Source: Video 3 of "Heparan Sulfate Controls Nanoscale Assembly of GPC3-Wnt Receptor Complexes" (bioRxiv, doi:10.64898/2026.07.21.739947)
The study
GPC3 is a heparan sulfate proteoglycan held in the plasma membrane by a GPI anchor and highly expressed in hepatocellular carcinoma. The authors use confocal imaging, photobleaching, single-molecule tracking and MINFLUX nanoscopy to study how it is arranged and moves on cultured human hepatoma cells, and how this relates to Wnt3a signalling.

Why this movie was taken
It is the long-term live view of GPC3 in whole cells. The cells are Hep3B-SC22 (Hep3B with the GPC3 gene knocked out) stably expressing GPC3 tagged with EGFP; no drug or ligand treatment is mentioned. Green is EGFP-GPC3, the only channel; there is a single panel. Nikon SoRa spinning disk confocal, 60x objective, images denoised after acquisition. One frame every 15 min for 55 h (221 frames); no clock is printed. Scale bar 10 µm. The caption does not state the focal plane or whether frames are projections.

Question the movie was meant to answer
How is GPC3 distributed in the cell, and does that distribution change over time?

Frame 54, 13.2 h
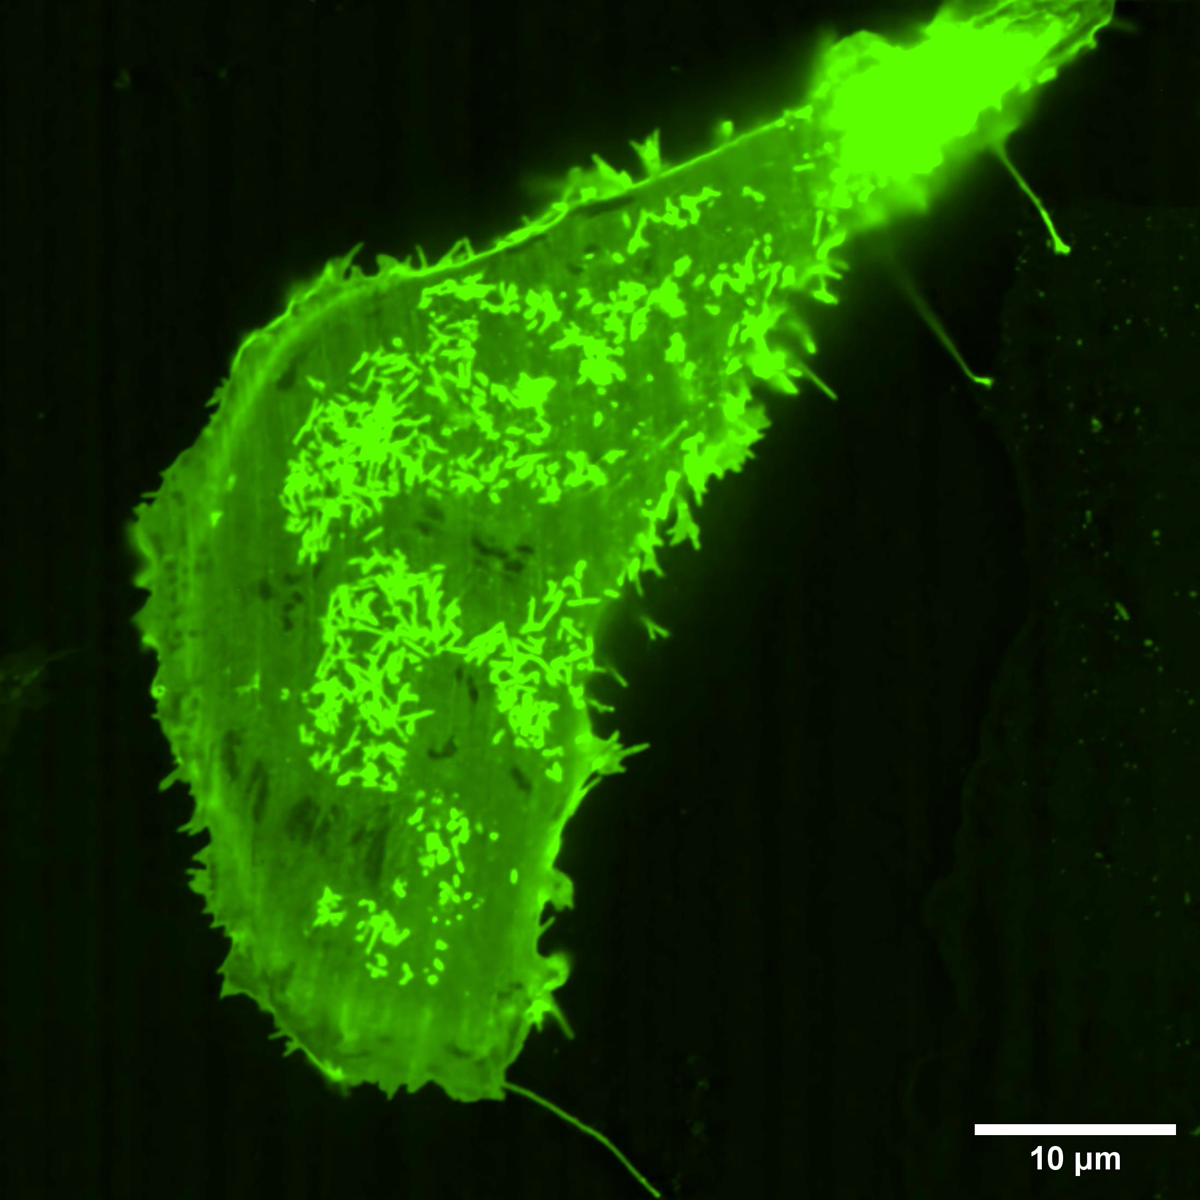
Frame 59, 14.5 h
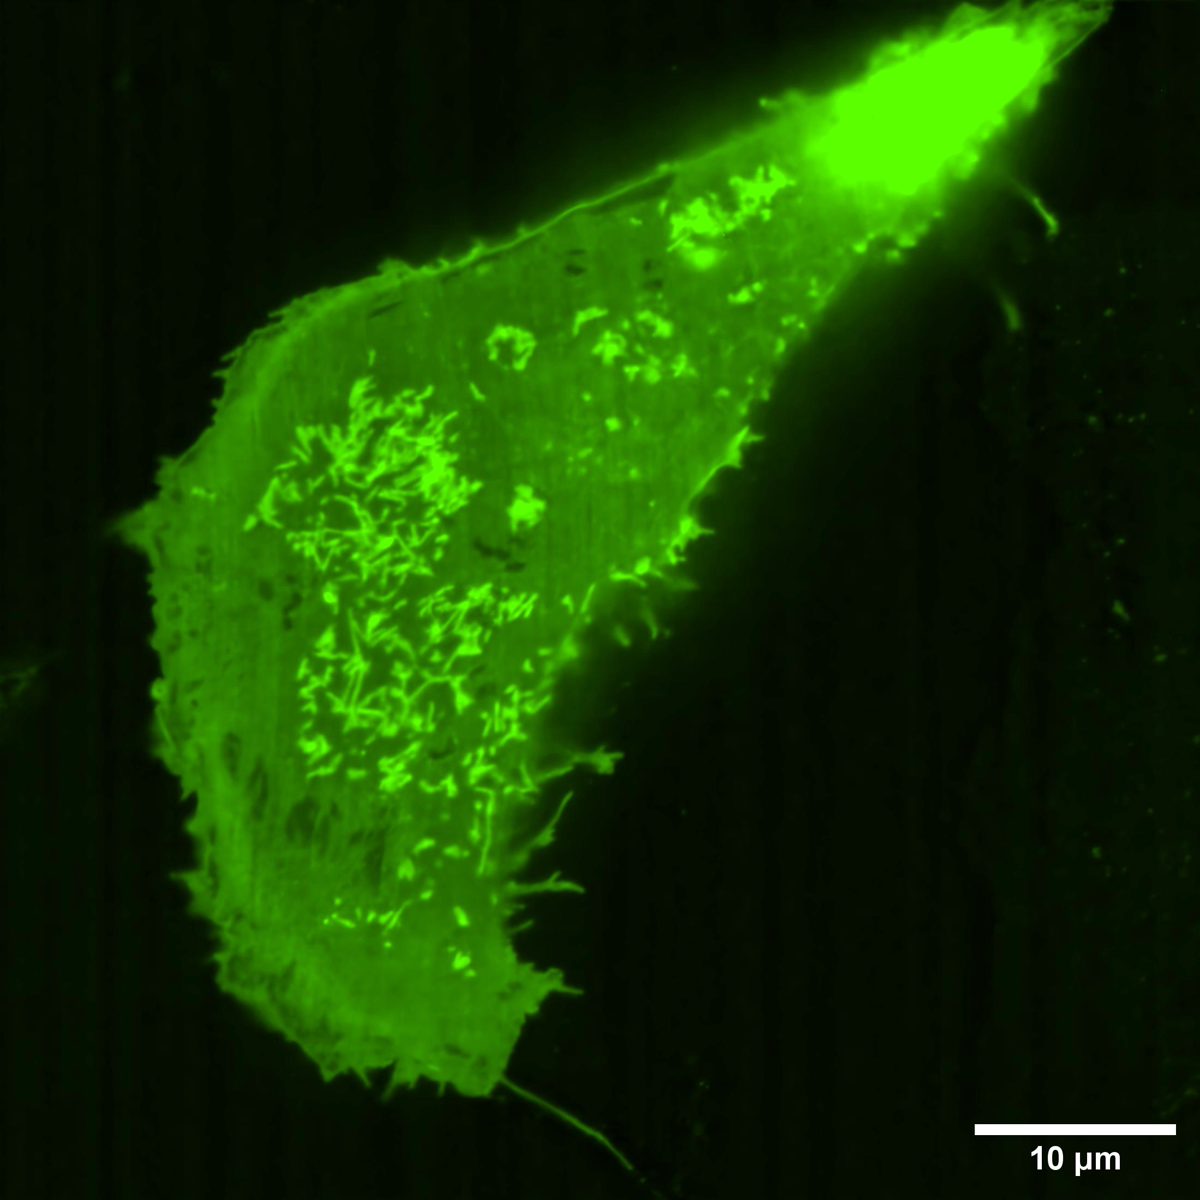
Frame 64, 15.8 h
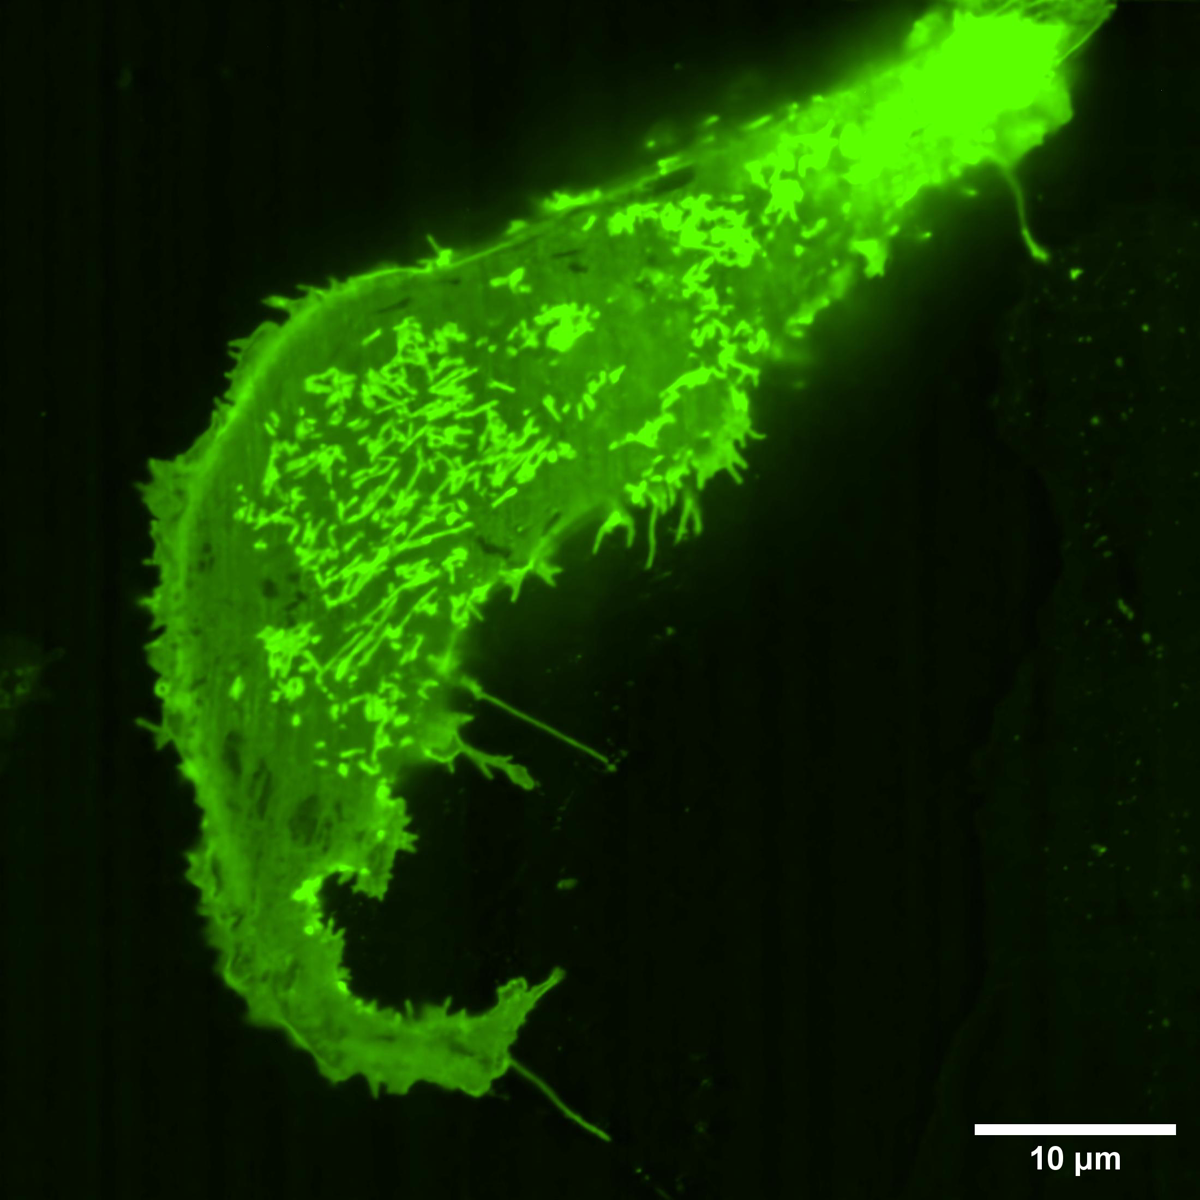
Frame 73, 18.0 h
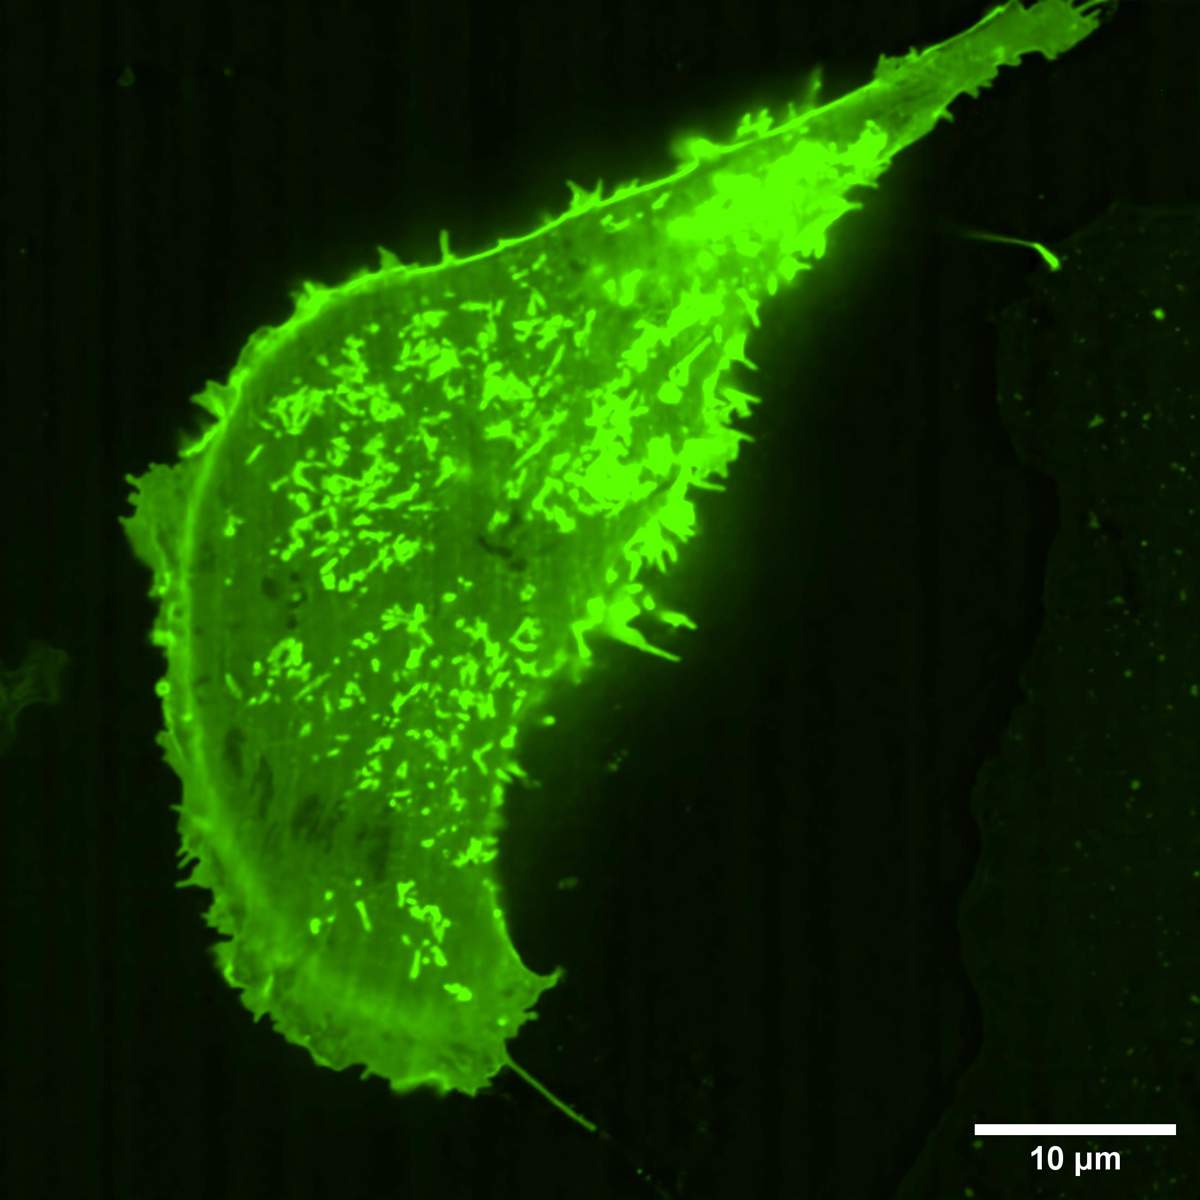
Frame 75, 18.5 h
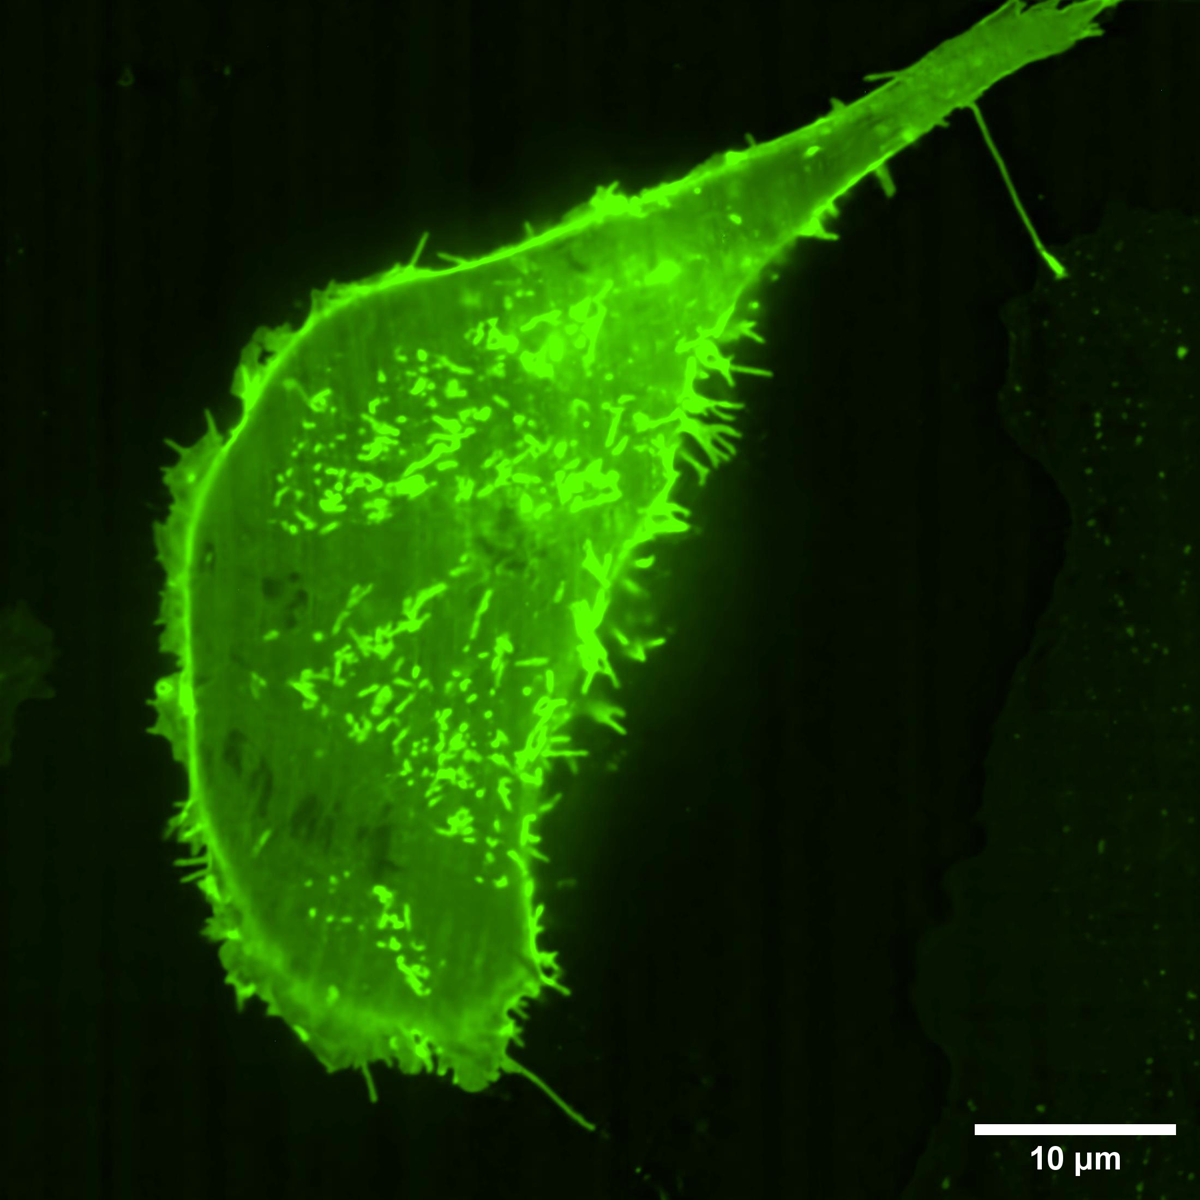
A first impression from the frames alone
The long-lived dark marks, a retraction-fibre bundle, a folded GPC3 body and the later cell margin all coincide at one site. Seen: curved dark marks stay at one place from at least 13.2 to 18.0 h. When the cell rounds, a dense bundle of bright fibre segments runs through about the same place (18.8, 20.2 h). A folded GPC3-rich body with a ringed lobe is there at 21.2 h, and the re-spread margin comes to rest close by at 22.0-22.8 h, much as it did at 17.2 h. Established: focal adhesions usually turn over within an hour or so, whereas clathrin-associated reticular adhesions are long-lived, can persist through mitosis and help cells re-spread. Inference: the marks may be an unusually durable adhesion that keeps GPC3 out and marks a place for the cell to recover. The match comes from positions in the contact sheets, and fibres are numerous on that side, so chance overlap is possible.

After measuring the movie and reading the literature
Dark marks under one cell hold its fibres
In one filmed liver cancer cell, small dim patches on its underside stayed fixed to the dish for about 16 hours, some lay where thin tethering fibres ended, and two left a glowing imprint of the same shape on bare dish.

This is one cell seen in one channel. What the dark marks are made of, and whether the rounding is mitosis, cannot be tested here.

The underside of the first spread cell carries small patches where EGFP-GPC3 is dim. After drift correction, 11 of 11 followed marks hold their place from early in the movie and 10 of 11 are still there just before rounding, about 16 h in all. Bright bundles move over them, so they belong to the cell-dish interface.

When the cell rounds at 18.75 h, a dense inner bundle of fibres lies on the central marks: 35-54% of their area is on fibre in 8 of 8 frames, against 4-11% by chance. Of five deep exposed marks, four lie within 3 px of fibre at 19.25-19.5 h. The joint result is strongest then and weak at 20.25 h (p 0.055). Near the old margin, 3 of 9 exposed marks had no fibre within 25 px. Before rounding, when the lower right margin withdrew, fibres were left ending on 2 of 2 uncovered marks, though other fibres ended where no mark is seen. So some marks hold fibres; not all fibres need a mark.

At 20.75-21.5 h blebs and a ringed sheet run along the central fibres and over the marks. The resting margin is no nearer than for a quarter or more of nearby points, so that part of the finding is dropped.

Afterwards the central marks do not return dark; 2 of 22 marks do. At 6 of 22 a bright static residue matches the old shape at small offset, most clearly at the two on bare dish, with correlation about -0.9. Eight of 22 show no significant imprint, and most residues are not unusually bright.

The best reading is that at least some marks are durable adhesions with little GPC3 that hold retraction fibres. Long-lived alphaVbeta5 adhesions that do this, and re-spreading to them, are known, as is re-spreading along fibres. Debris on the dish is the main rival: it could explain the two returning marks, but not pieces that come and go.

The source passages read discuss only bright bundles, and Fig 5D skips the rounded stage. The authors saw no GPC3 near focal adhesion markers, data not shown, which fits dim patches but does not identify them. The other three movies cannot test this. It is a new case of a known kind; the change from dim patch to bright imprint deserves a marker experiment with integrin beta5, paxillin and clathrin.

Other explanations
1. Debris or pits on the dish that lift the membrane and snag fibres (about 18%). For: L1 and B1 keep place and similar shape from f10 to about f160 (about 37 h), across rounding; residues sit on bare dish at U and R. Against: pieces come and go within the central cluster; most marks do not return dark; later marks form and elongate. A mixture of debris and adhesions is possible.
2. Classical focal or fibrillar adhesions (about 30%, within the adhesion total). For: elongated striped lower-left marks. Against (established knowledge): usually short-lived and largely disassembled at mitotic entry. Not separable without markers.
3. Organelle shadows (about 3%): against, fixed to the dish for hours with fibres ending there.
4. Chance overlap of fibres and marks (about 4%): disfavoured at C by placement nulls; U/R not tested by a null. For the margin, chance is not rejected.
5. Denoising or display artefact (under 1%): vertical stripes exist but lack the shapes and fibre linkage.

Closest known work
Nearest, PMC10920918 (opened, passages): long-lived alphaVbeta5 adhesions, some worm-like, anchor mitotic retraction fibres; re-spreading daughters reuse these sites; migratory fibres leave footprints. It cites Lock 2018 (not opened). Same: fibres held at existing adhesion sites, re-spreading. Differs: no markers here, hepatoma cell, marks seen as dim GPC3. Left as new: about 16 h of tracking by GPC3 alone, and the change from dim patch to bright same-shape imprint.
PMC7614879 (opened, passages): retraction fibres keep a memory of interphase shape and guide re-spreading; no GPC3.
PMC10225744 (abstract only): reticular adhesions at long-lasting flat clathrin lattices.
PMC12752613 (abstract only): larger glycoproteins such as MUC1 are sterically excluded from focal adhesions.
PMC11473597, PMC5674152 (openings only): retraction fibres and migrasomes left behind by cells.

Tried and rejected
Fibre-to-margin distance as a positive control failed (median 41-51 px against 25-41 px for all pixels); U/R is a partial substitute, by eye only. First joint test returned nothing (mask fault), redone. First imprint test on a bare-dish mask excluded the key marks; on the one mark left, 0.11 was not above its null (99.9th percentile 0.49); redone by shape. Margin resting at the mark: not above chance. Return of the central marks: absent, while the same measure finds L1 and B1 returning. Marker tests cannot be run on this movie.

